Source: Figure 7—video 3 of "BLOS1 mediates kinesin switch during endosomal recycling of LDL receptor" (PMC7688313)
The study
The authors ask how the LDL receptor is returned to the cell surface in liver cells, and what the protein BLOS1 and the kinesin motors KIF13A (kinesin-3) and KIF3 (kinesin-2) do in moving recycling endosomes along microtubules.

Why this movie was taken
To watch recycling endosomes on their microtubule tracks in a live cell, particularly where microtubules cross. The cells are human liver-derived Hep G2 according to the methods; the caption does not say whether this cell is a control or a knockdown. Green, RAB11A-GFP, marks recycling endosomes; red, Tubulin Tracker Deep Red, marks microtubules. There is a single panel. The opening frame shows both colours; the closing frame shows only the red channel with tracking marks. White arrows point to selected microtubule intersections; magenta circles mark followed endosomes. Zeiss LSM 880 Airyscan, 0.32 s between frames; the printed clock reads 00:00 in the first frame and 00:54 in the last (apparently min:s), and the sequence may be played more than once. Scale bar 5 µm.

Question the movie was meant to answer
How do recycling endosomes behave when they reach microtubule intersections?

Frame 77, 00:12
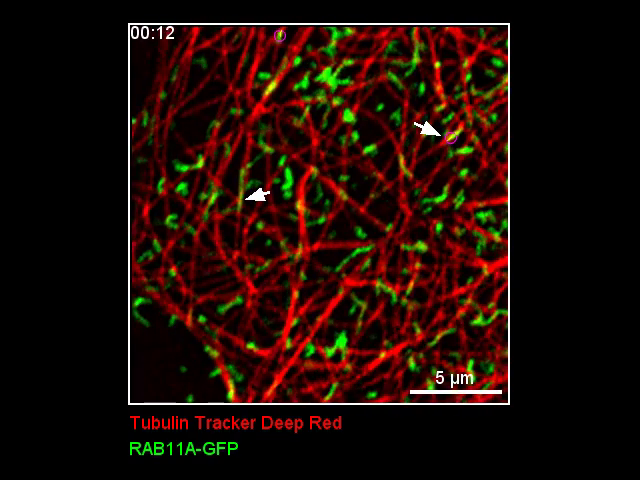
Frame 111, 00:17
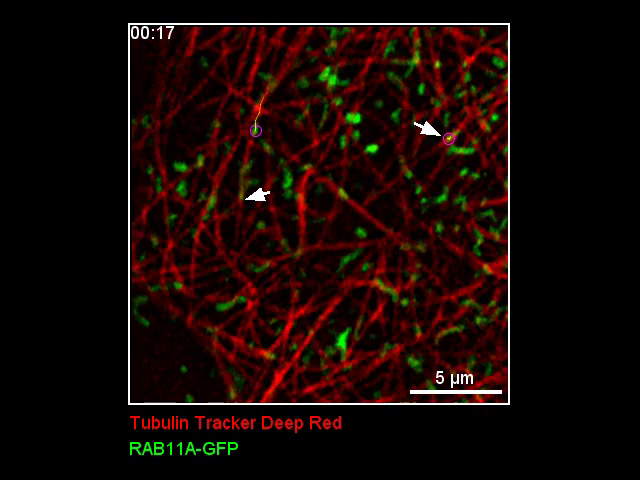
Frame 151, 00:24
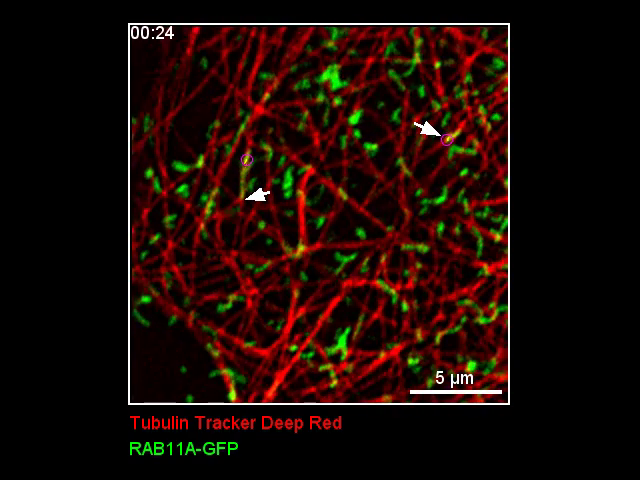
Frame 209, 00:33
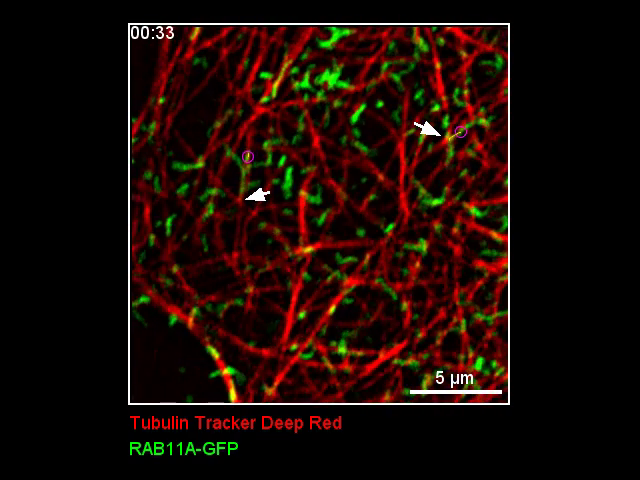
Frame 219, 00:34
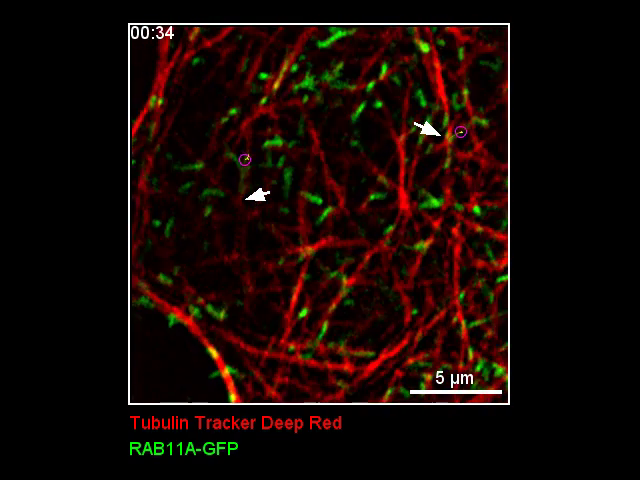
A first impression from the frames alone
Long arrest at a crossing ends in a sudden inward release along the arrival path. Seen: the first followed endosome arrives at about 00:11, jitters by less than a few tenths of a micrometre for about 21 s, jumps back about 0.8 µm near 00:32, pauses, then leaves the field inward just after 00:40. Oblique filaments stay traceable on both sides of the crossing, so the track did not visibly end. The background does not explain why a held endosome goes back rather than through, or why release is a burst rather than a slide. Inference: a motor stalemate breaks, a tether lets go, or the endosome steps onto a near-parallel filament of opposite polarity.

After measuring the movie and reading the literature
Recycling endosome stalls at crossing, then goes back
One recycling endosome stopped for about 21 seconds where microtubules cross and then travelled back toward the cell centre along nearly the same line and at about the same speed as it came, which is the reversal the authors made the movie to show.

What cannot be tested comes first: this movie carries no motor, polarity or depth information, so the cause of the stall and of the return is inference, from one event in one cell.

An elongated recycling endosome runs outward along an oblique microtubule at 0.65 um/s and stops at the arrowed crossing at about 11 s. It stays for about 21 s with scatter of 0.05-0.065 um, through two focus dips. At 32.3 s it starts back along the line it came in on. The authors' labels on a second copy of the recording put the perinuclear side at the upper right, so the return is inward.

Several details of the first reading fail. The release is not a burst: its first leg is 0.62 um/s, like the arrival. The object is a bar about 1 um long whose inner end leads the way out and joins a resident cluster within about a second. The circle's apparent pause at 0.76 um marks the trailing part of that streak and overlaps a focus loss. The signal then sits in the cluster until about 38 s before a similar amount of green leaves inward; identity through the cluster is likely, not proven. The return track matches the arrival to about 0.1 um until the last micrometre, where it lies 0.2-0.34 um aside. Focus was already shifting from about 30 s, but the vacated stretch stayed empty after refocusing, so a focus-made reversal is unlikely.

The simplest explanation is a blocked outward run with an inward motor eventually winning. Reconstituted kinesin-3/dynein vesicles pause longer before reversals and keep their run speed. Against an active tug-of-war, the inner end hardly moved for 12 s, while published vesicles elongate during pauses. A tether that lets go stays a live rival.

There is no independent repeat in three movies opened; Figure 7-video 2 is the same recording. Both arrowed crossings here end in reversal, but the authors chose them, and the second hold lasted only about 5 s. Of three holds of 15 s or longer that I measured, only this one reversed, so a long stall does not by itself predict return.

The source paper reports this event in its caption and plots the frequency in Figure 7d (10% control, 77-79% after knockdown). Endolysosomes were already known to reverse at crossings. What is added is one dwell time, one pair of speeds and a shape.

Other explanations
1. Passive tether or docking that lets go (0.2). For: still bar for 12 s; a green spot at 0-0.2 um remains after the bar leaves and fades at about 40 s. Against: a separate endosome just below the crossing can supply that spot. Untested: no tether marker.
2. Step onto a near-parallel filament of opposite polarity as the main cause (0.15). For: 0.2-0.34 um offset in the last micrometre. Against: offset is about 0.1 um or less over the first 2.3 um, so a visible switch comes only after the reversal; it could also be circle placement. Untested: needs 3D tracking and plus-end labels.
3. Focus shift produces the reversal (0.05). For: focus was already moving from about 30 s, so the streak could in part be a structure coming into plane. Against: the inner end advances step by step while tubulin stays in place, and the vacated zone stays empty after refocusing. As a contributor to the apparent 33.3-35.2 s pause: about 0.5.
Separate question: was the object leaving at 38-40 s another one, swapped in the cluster? About 0.15. Cluster signal rises then falls by a similar amount, which fits transit but also an equal swap. It would not undo the start of the reversal.

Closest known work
Nearest: PMC7688313 (opened), the same event as pause then reversal. Left as new: one dwell time, one pair of speeds, the bar shape and the cluster stop, all from one event.
PMC10662051 (opened; D'Souza 2023): kinesin-3 (KIF16B) plus dynein vesicles in vitro; 81% of reversals follow a pause, reversal pauses are longer, run speeds unaffected, vesicles elongate in pauses, one paused 7-49 s before a minus-end run. Same: long pause, reversal, normal speed. Differs: synthetic vesicles on microtubules in vitro, and elongation not seen here.
PMC5482975 (opened; Verdeny-Vilanova 2017): endolysosomes pause at tight crossings by size, and pass, pause, switch or reverse (citing Balint 2013). Same: site and outcomes. Differs: cargo.
PMC3573032 (abstract only): simulated switching at filament crossings.
PMC12937800 (only reference-list passages returned; abstract opening seen): pauses as active, motor-driven states.
PMC2533098 (abstract only): myosin-Vb as a tether of peripheral recycling endosomes, a lead for the tether rival.

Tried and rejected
Repeated frames: none in the first 60 steps. Drift: rejected on the kymograph; the first registration window held the static arrow and was discarded, then repeated without it. Focus loss as cause of the reversal: judged unlikely, not excluded, since focus was moving from about 30 s. Drawn trail as signal: overlays masked using the red-only pass; values under the circle remain uncertain and the crossing zone fluctuates with the mask. Repeat in Figure 7-video 2: rejected, same recording. Burst release: rejected on speed. Inner-end values after 32.96 s in a check discarded, as the fit loses the bar at the cluster. Not done: dwell-time distribution, the knockdown half of Figure 6-video 1, any motor or polarity test.

